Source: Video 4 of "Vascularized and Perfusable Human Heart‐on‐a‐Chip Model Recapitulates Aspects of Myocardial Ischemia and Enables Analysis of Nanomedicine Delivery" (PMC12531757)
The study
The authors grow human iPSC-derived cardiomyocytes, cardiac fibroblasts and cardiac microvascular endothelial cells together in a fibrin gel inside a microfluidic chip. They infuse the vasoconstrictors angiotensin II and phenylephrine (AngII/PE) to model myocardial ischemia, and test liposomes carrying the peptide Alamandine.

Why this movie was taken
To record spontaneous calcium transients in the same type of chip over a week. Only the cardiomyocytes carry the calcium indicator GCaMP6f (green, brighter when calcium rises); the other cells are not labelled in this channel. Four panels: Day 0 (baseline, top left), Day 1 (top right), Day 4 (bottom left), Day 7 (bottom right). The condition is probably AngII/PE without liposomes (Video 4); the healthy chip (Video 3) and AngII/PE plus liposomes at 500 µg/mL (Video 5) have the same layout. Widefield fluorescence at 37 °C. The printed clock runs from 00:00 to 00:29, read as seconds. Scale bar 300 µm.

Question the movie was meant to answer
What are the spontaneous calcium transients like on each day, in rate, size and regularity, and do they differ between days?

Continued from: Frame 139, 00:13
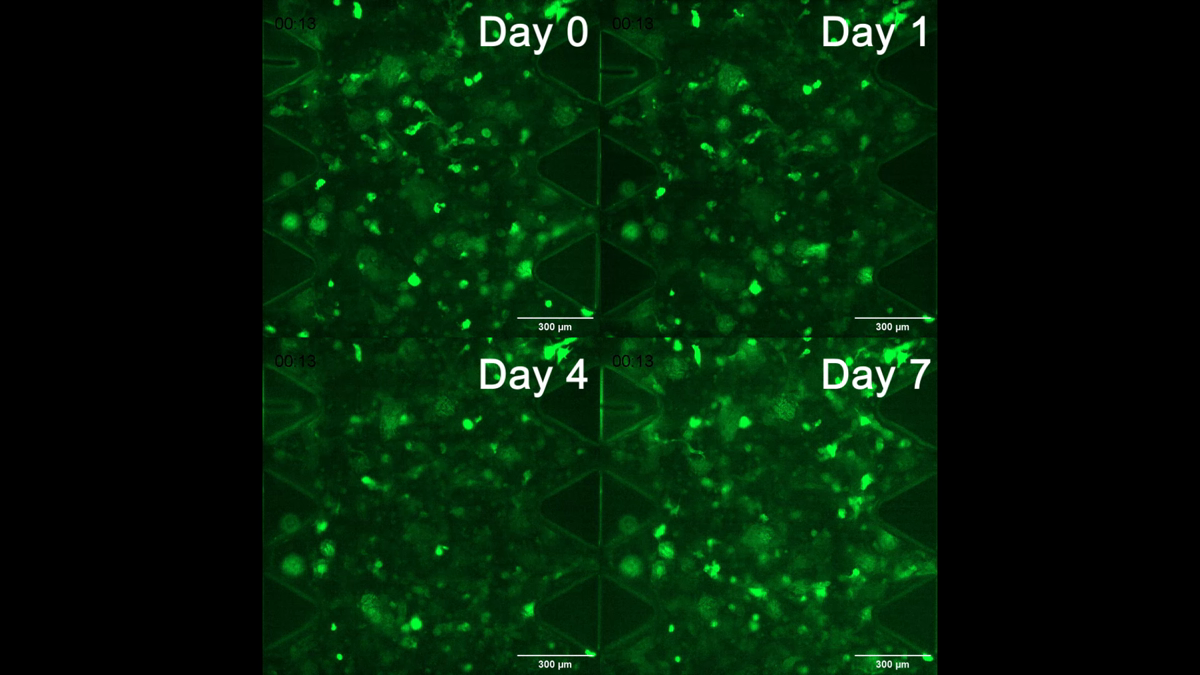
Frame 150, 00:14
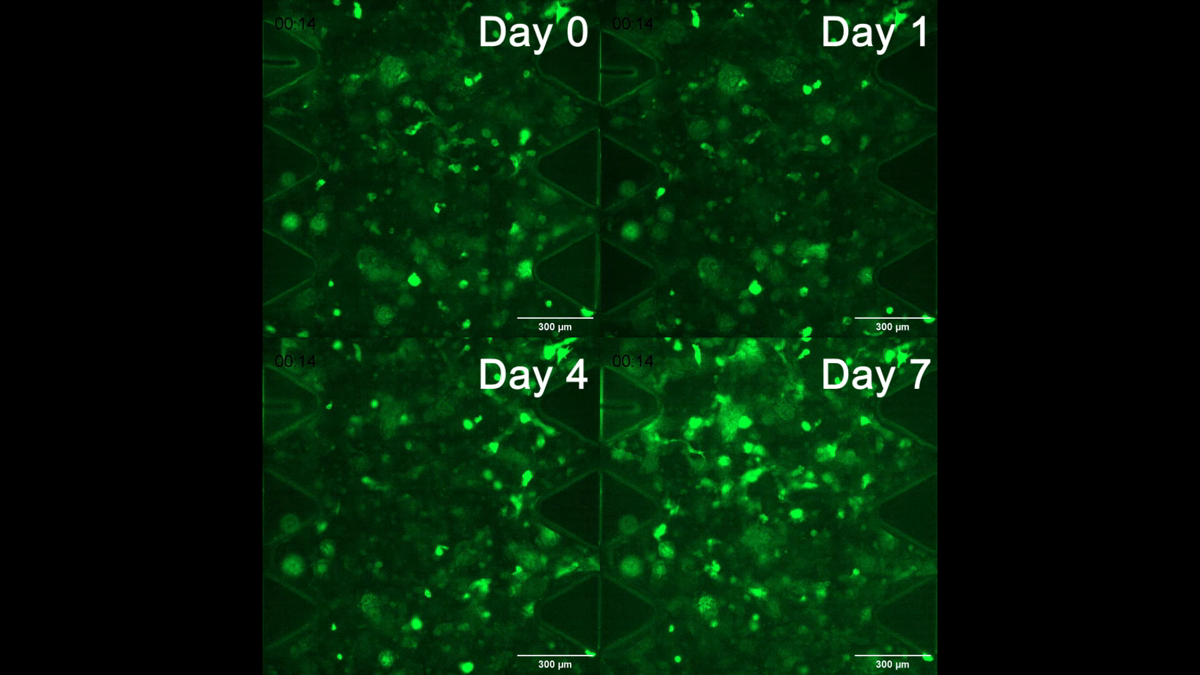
Day 7 cardiomyocytes extend the delayed event from the upper left group into the upper centre within about half a second, while cells by the upper and middle right posts clear calcium. The upper centre last fired about 9.4 s ago and again follows the upper left at the same short lag, so this left-to-centre network conducts as one unit. Excitation circling from the right around recovering tissue could produce this event, but the right fired after the left last time, so a separate slow rhythm fits at least as well. The lower textured clump fires again, having now kept a spacing of 4.2 s over several firings whatever its neighbours do, the mark of its own pacemaker.

Day 4 cells start their next beat on the right again, between the middle and lower posts and then upward, about 5.4 s after the last start. This supports a stable leading region there. On Day 0, cells by the middle right post fire again on schedule as the upper left relaxes. Day 1 cells mostly clear calcium, while the rounded cell right of centre fires on a steady 3.4 s cycle, about half the interval of its surroundings, so it too is probably self-paced.

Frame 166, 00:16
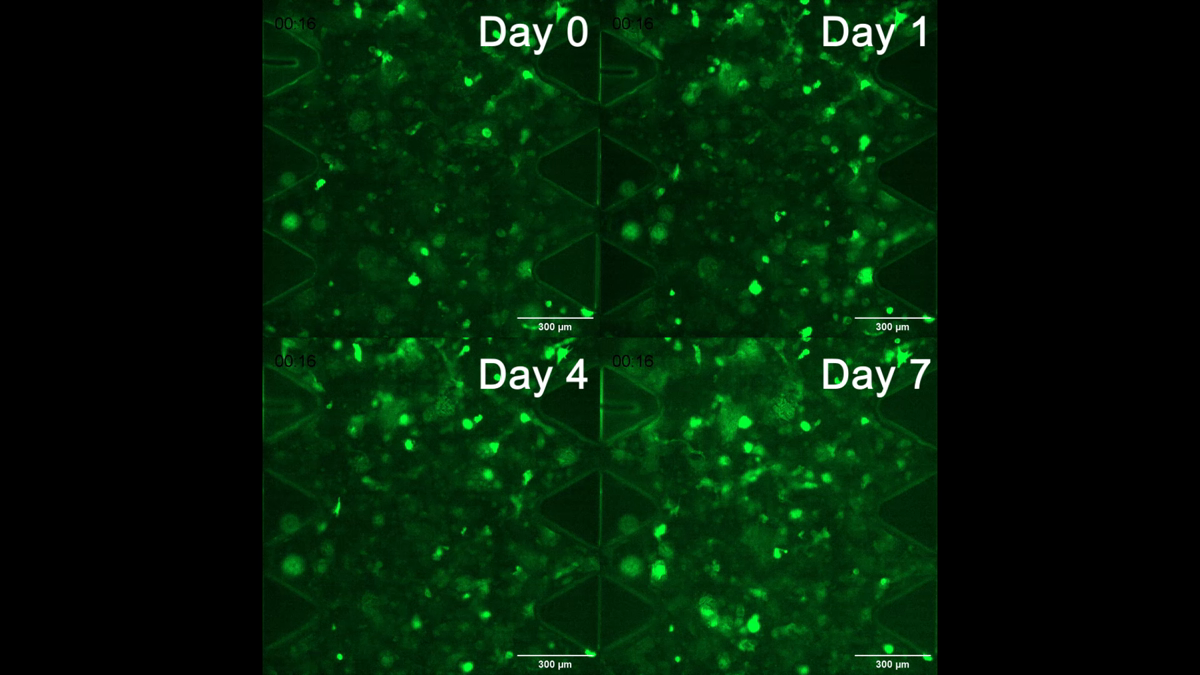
On Day 7, cells just below and beside the lower textured clump fire, together with a rounded clump near the left posts. The cells beside the textured clump return after about 6.6 s and the rounded clump after 5.5 s, while the textured clump, which fired only about 1.7 s earlier, keeps its own 4.2 s rhythm. Three neighbouring patches within a few hundred micrometres thus run at different periods, which suggests little coupling between them. The upper cells are still clearing calcium and do not follow.

On Day 1, cells by the lower right post fire first, and the upper left-of-centre and upper right groups follow 0.8 s later. Last time the upper cells were ahead. The lower right returned after 5.0 s and the upper cells after 6.2 s, so the faster patch has moved ahead, which weakens my case for a consistent upper leading region.

Day 4's beat again travels from the right posts to the upper centre and upper left-of-centre clump after its usual second, but the first cells between the middle and lower posts are already clearing calcium, and the upper left and much of the centre have stayed quiet. On Day 0, the right-hand cells relax as a patch below the upper right post fires.

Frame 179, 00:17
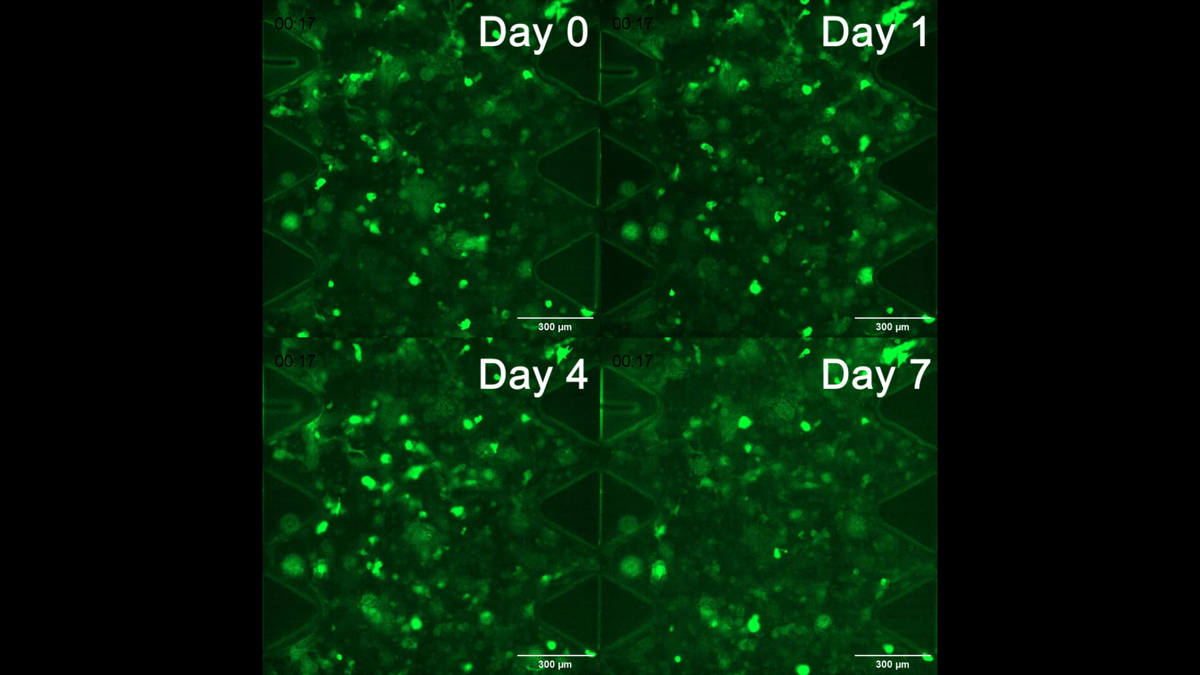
On Day 4, the cardiomyocytes of the upper left and centre now fire together, about 3 s after the right-hand cells, which have largely cleared their calcium. A rounded cell near the left posts and another in the upper centre fire first, then the upper left and a lower textured clump, and finally the thin branched cell and the central clump, all within about a second. Over three beats the left has trailed the right by 1.0, 1.8 and then about 3.2 s, because it repeats every 6 to 7 s and the right every 5.4 s. A fixed slow relay would hold one lag, so the left and centre probably have their own pacemaker and only weak coupling to the right.

Day 0 cells run from the upper left into the centre and lower central cluster for a further cycle, about 5 s on, so the upper left-to-centre step is the steadiest sequence. On Day 1, the centre and left begin following the upper cells, nearly 7 s after their last turn.

Day 7 cells mostly clear calcium. The upper tissue does not follow the lower cells; only scattered cells, including a rounded one below the middle right post, rise late. That fits unconnected rhythms, or a relay blocked by refractoriness or weak coupling.

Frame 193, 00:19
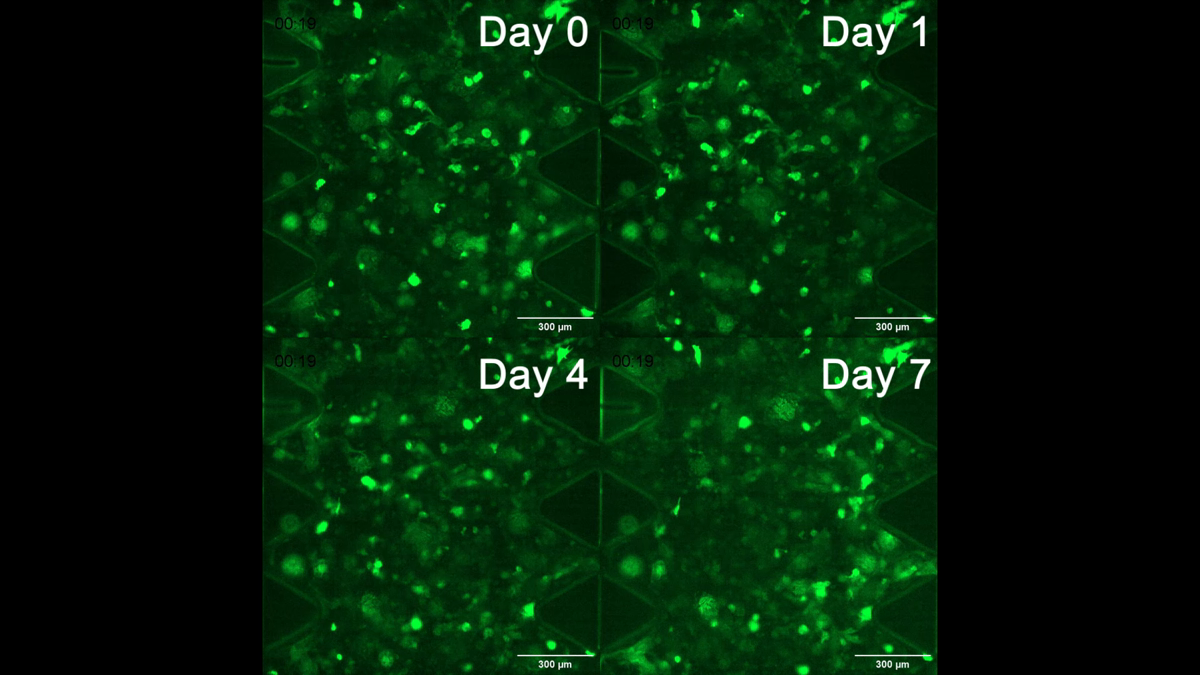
Day 7 cardiomyocytes begin another beat along the right-hand side. The lower textured clump fires first, then within about a quarter second cells beside the lower and middle right posts, then the upper textured clump and, near 19.2 s, cells below the upper right post, while the centre and most of the left stay quiet. The right last fired 6.3 s ago, the same wait as before, whereas the clump keeps its 4.2 s spacing; at the right's previous beat the clump was nearly 2 s from firing. So brief a lead is probably coincidence between two independent rhythms, and the right does not need the left in order to beat.

Day 0 cells carry their beat into the cluster beside the lower right post, about 5 s after its last turn, and then into the elongated cells of the upper centre, nearly 6 s after theirs. Those cells preceded the cluster earlier, so I overstated the fixed order: each patch is steady, but their periods differ.

On Day 1, the left and then the lower centre follow as right-hand cells clear calcium, with a lag that has grown to about 1.8 s. Day 4 mostly relaxes, with late firing again in the lower gel.

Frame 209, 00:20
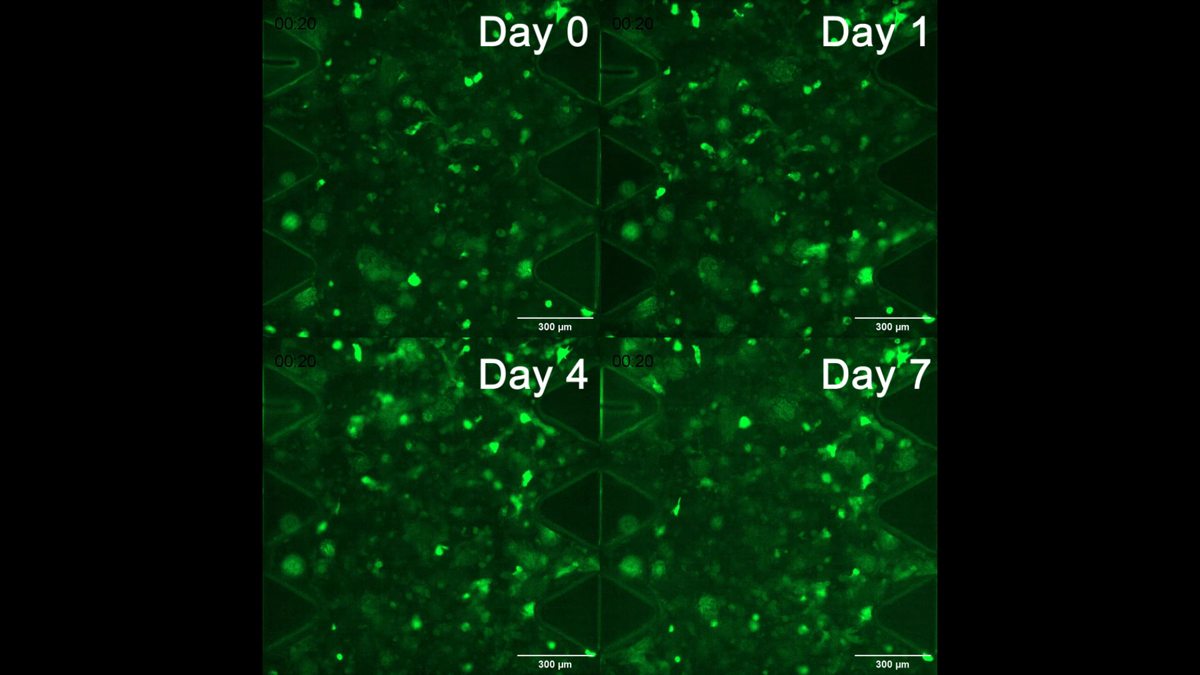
On Day 4, the cardiomyocytes start another beat from the right. Cells between the middle and lower right posts lead, those beside the middle and upper right posts follow, and the upper centre and upper left-of-centre clump come last, within about a second. This start comes 5.3 s after the previous one, and the steps repeat with the same delays, so the right and upper centre behave as one conducting network with a stable pacemaker region. The upper left stays out of it. A rounded cell near the left posts fires about 2 s after the upper left's last beat, as it has after each earlier one, so it may be a late follower of that side or a pacemaker of matching period.

Day 7's beat climbs to the upper right post, and a patch near the upper left post lights up, but most of the centre and left remain quiet as the lower right clears calcium, consistent with weak coupling between the two sides.

Day 1 restarts by the lower right post and lower centre while the upper cells relax. The lower right returns after about 5 s against 6.2 s for the upper cells, which favours a separate, faster pacemaker there. On Day 0, most cells clear calcium as lower left clumps fire late.

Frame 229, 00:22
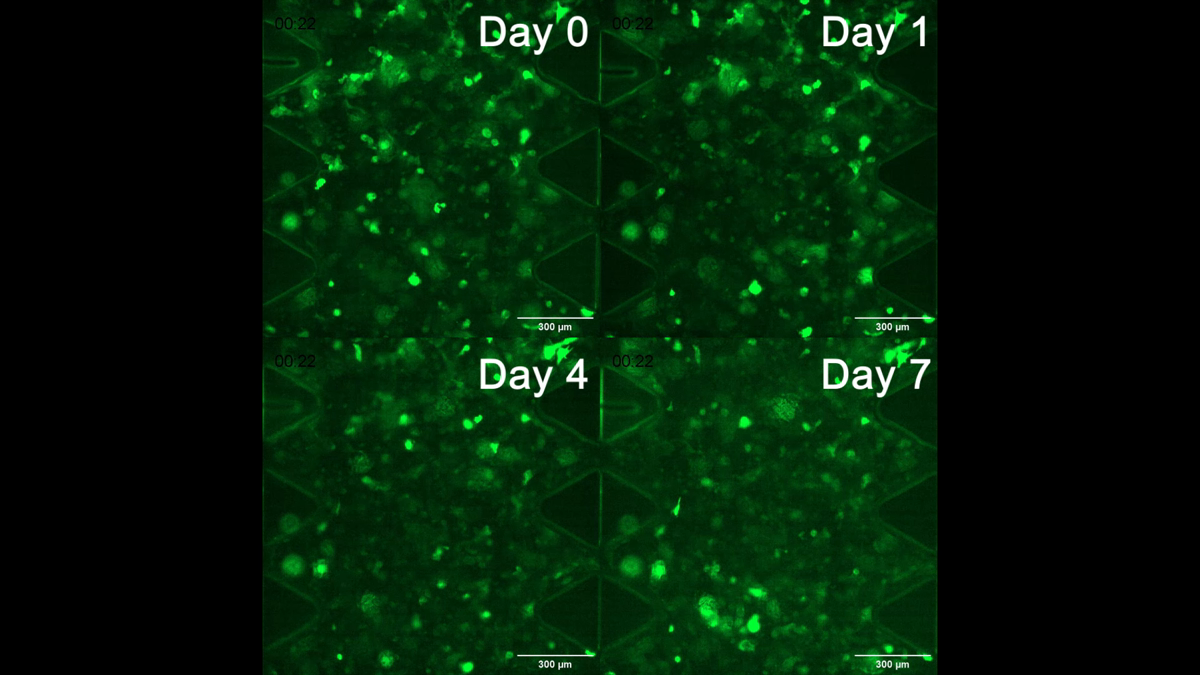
Day 0 cardiomyocytes restart from the left: cells beside the middle left post fire first, then the upper left group and the centre, about 5 s after their last turn. This time cells by the middle right post follow within about 0.6 s, whereas they previously fired as the left relaxed. The right-hand cells cycle every 4.4 s or so and the upper left every 5 s, so the lag has shrunk beat by beat; separate pacemakers drifting in phase fit better than one fixed relay.

On Day 1, the upper left-of-centre clump and the right-post cells fire together about 6 s after their last beat. They again come after the lower right group, but 2.2 s after it rather than 0.8 s, so the lower group is running ahead on a shorter cycle, not triggering them.

Day 4's right-hand and upper cells clear calcium without visibly recruiting most of the centre; late firing is confined mainly to lower clumps.

On Day 7, a rounded clump near the lower left post fires over a second before the lower textured clump and its neighbours. Each keeps its own interval, 5.6 s for the rounded clump, 4.2 s for the textured one and about 6.5 s for the cells beside it, so none need be triggering the others. The upper tissue mostly stays quiet.

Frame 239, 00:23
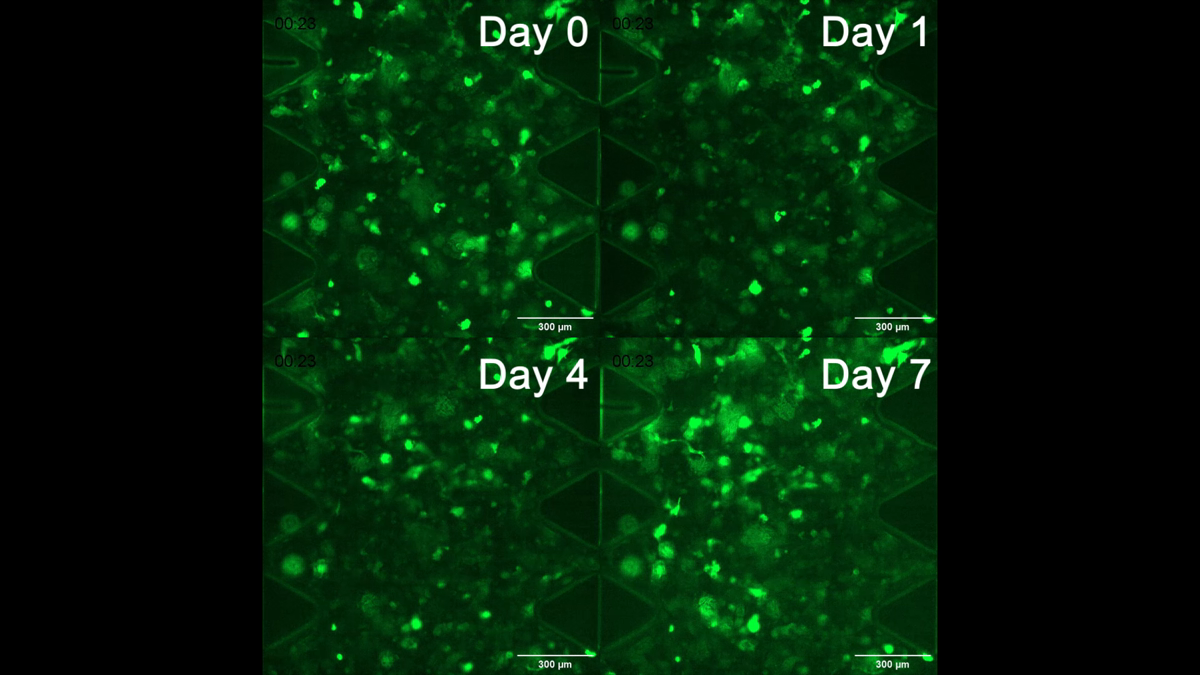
Day 7 cardiomyocytes now carry a beat from the lower centre into the upper tissue. Cells above the lower textured clump fire first, then those beside the left posts, then the upper left group with its thin branched cell, and finally the upper centre, within about a second, while the right side stays largely quiet. This is the third passage along the same route with nearly the same delays, close to 1 mm/s, so it is good evidence of slow conduction within this network. The upper left last fired 9.4 s ago, and the wait before that was 9.2 s. Such even spacing, unmoved by the lower clump's firing every 4.2 s, favours a slow pacemaker of its own over intermittent capture by the clump.

Day 4's upper left and centre also start to fire, over 4 s after the right-hand cells and 6.5 s after their own last beat. They were not skipped but run to their own interval, so a separate pacemaker there is likelier than a long relay delay.

On Day 0, activity reaches the lower centre, about 6 s after its last turn, and the cluster beside the lower right post, about 5 s after its own. Day 1's lower cells relax while the right-hand cells stay high and the left remains quiet.

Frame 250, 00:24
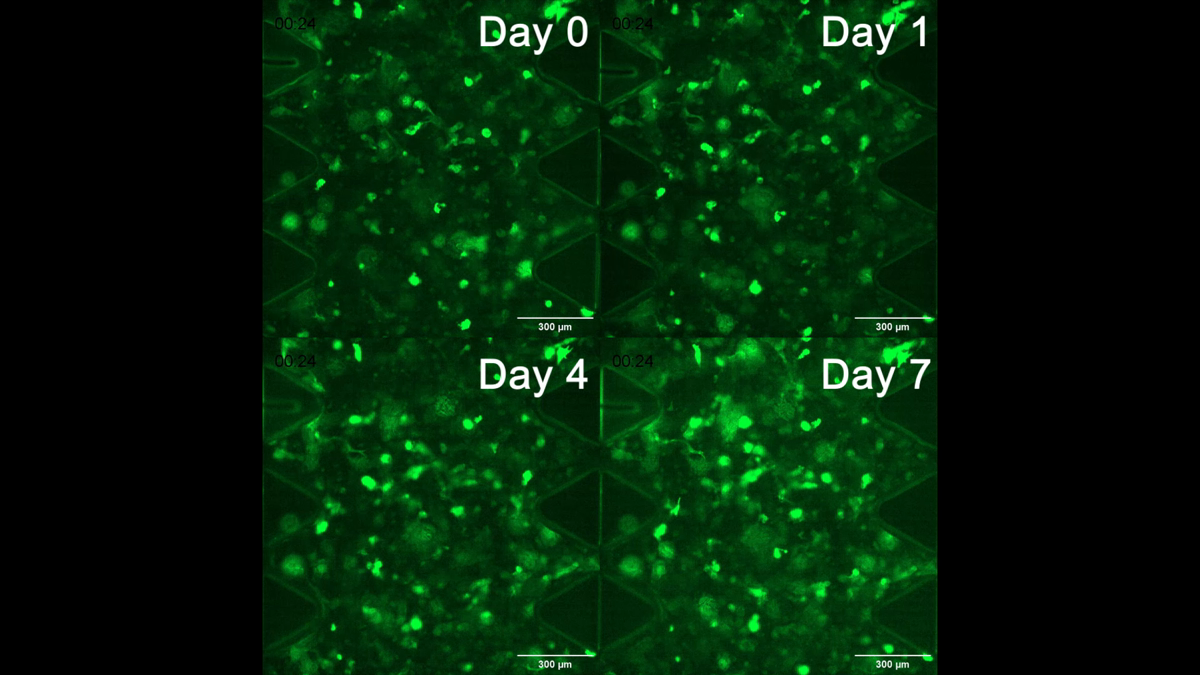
On Day 4, the cardiomyocytes finish recruiting the left side and then light up on the right. The upper left group, with its thin branched cell, the cells by the left posts and the central clump fire first; about 0.8 s later, cells beside the middle and lower right posts rise while the left stays high. The right last started 5.3 s ago, its usual interval, so this is probably its own next beat rather than excitation returning from the left. The left fires over 4 s after the previous right-hand beat, where it began about one second behind, so I overstated a single right-sided leader; two weakly coupled regions of different period fit better.

Day 7's centre is followed by the right-hand cells, as near 5 s. The right also fired twice without the centre and has waited 6.3 s as before, so this could be coincidence as easily as relay.

On Day 1, cells left of the lower centre fire before those above and the upper left, nearly 7 s on, and about 2.2 s after the upper right. On Day 0, the elongated upper-centre cells again follow the lower right cluster, as near 19 s, but by 1.4 s rather than 0.4 s.

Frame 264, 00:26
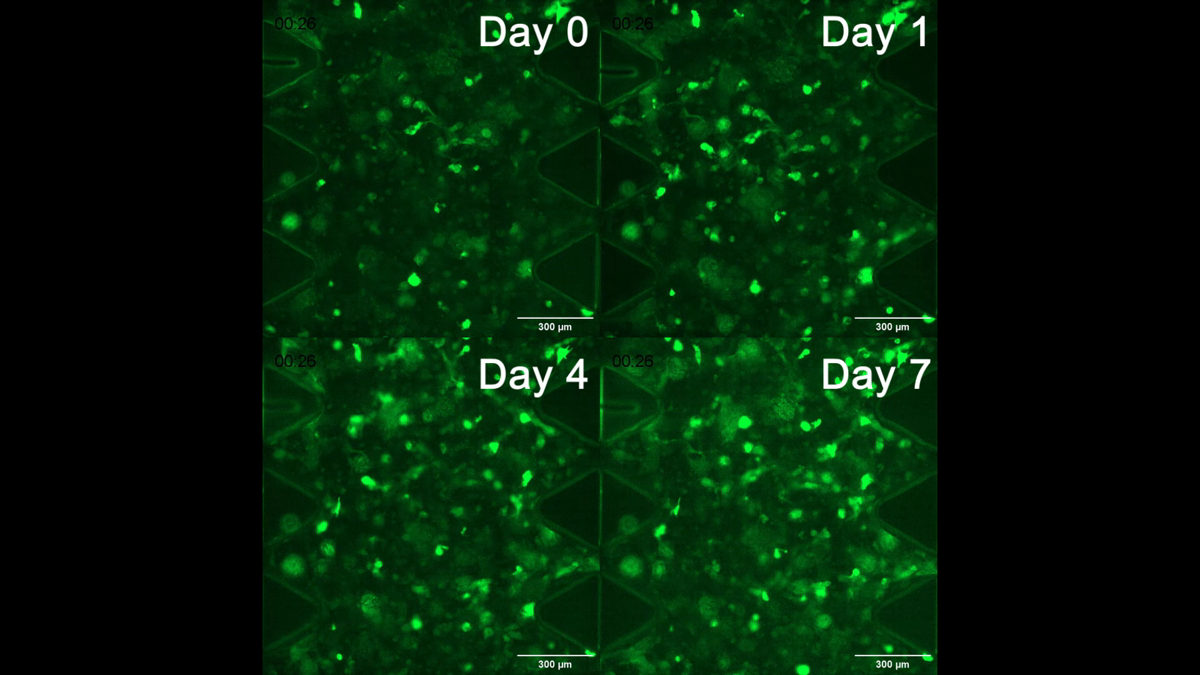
Day 4 cardiomyocytes carry the right-sided beat up to the upper right post, then to the top of the gel and the upper left-of-centre clump, within about a second. Meanwhile the upper left group and its thin branched cell clear the calcium from their own separate event. This is the usual route at the usual 5.3 s spacing, so the right probably kept its own pace rather than being re-excited from the left. A rounded cell near the left posts again fires about 2 s after the upper left group, a lag it has held each time, so it may be linked to that side.

Day 7's beat now reaches the right-hand cells up to the upper right post as the left relaxes, about 6 s after they last fired; they thus keep a shorter interval than the left.

On Day 1, the centre and left fire before the group beside the lower right post, as near 7 s. That group returns about 5.5 s after its last turn, sooner than the upper or left cells do, so its place in the order shifts from cycle to cycle and it need not lead or close anything. Day 0 cells mostly clear calcium.

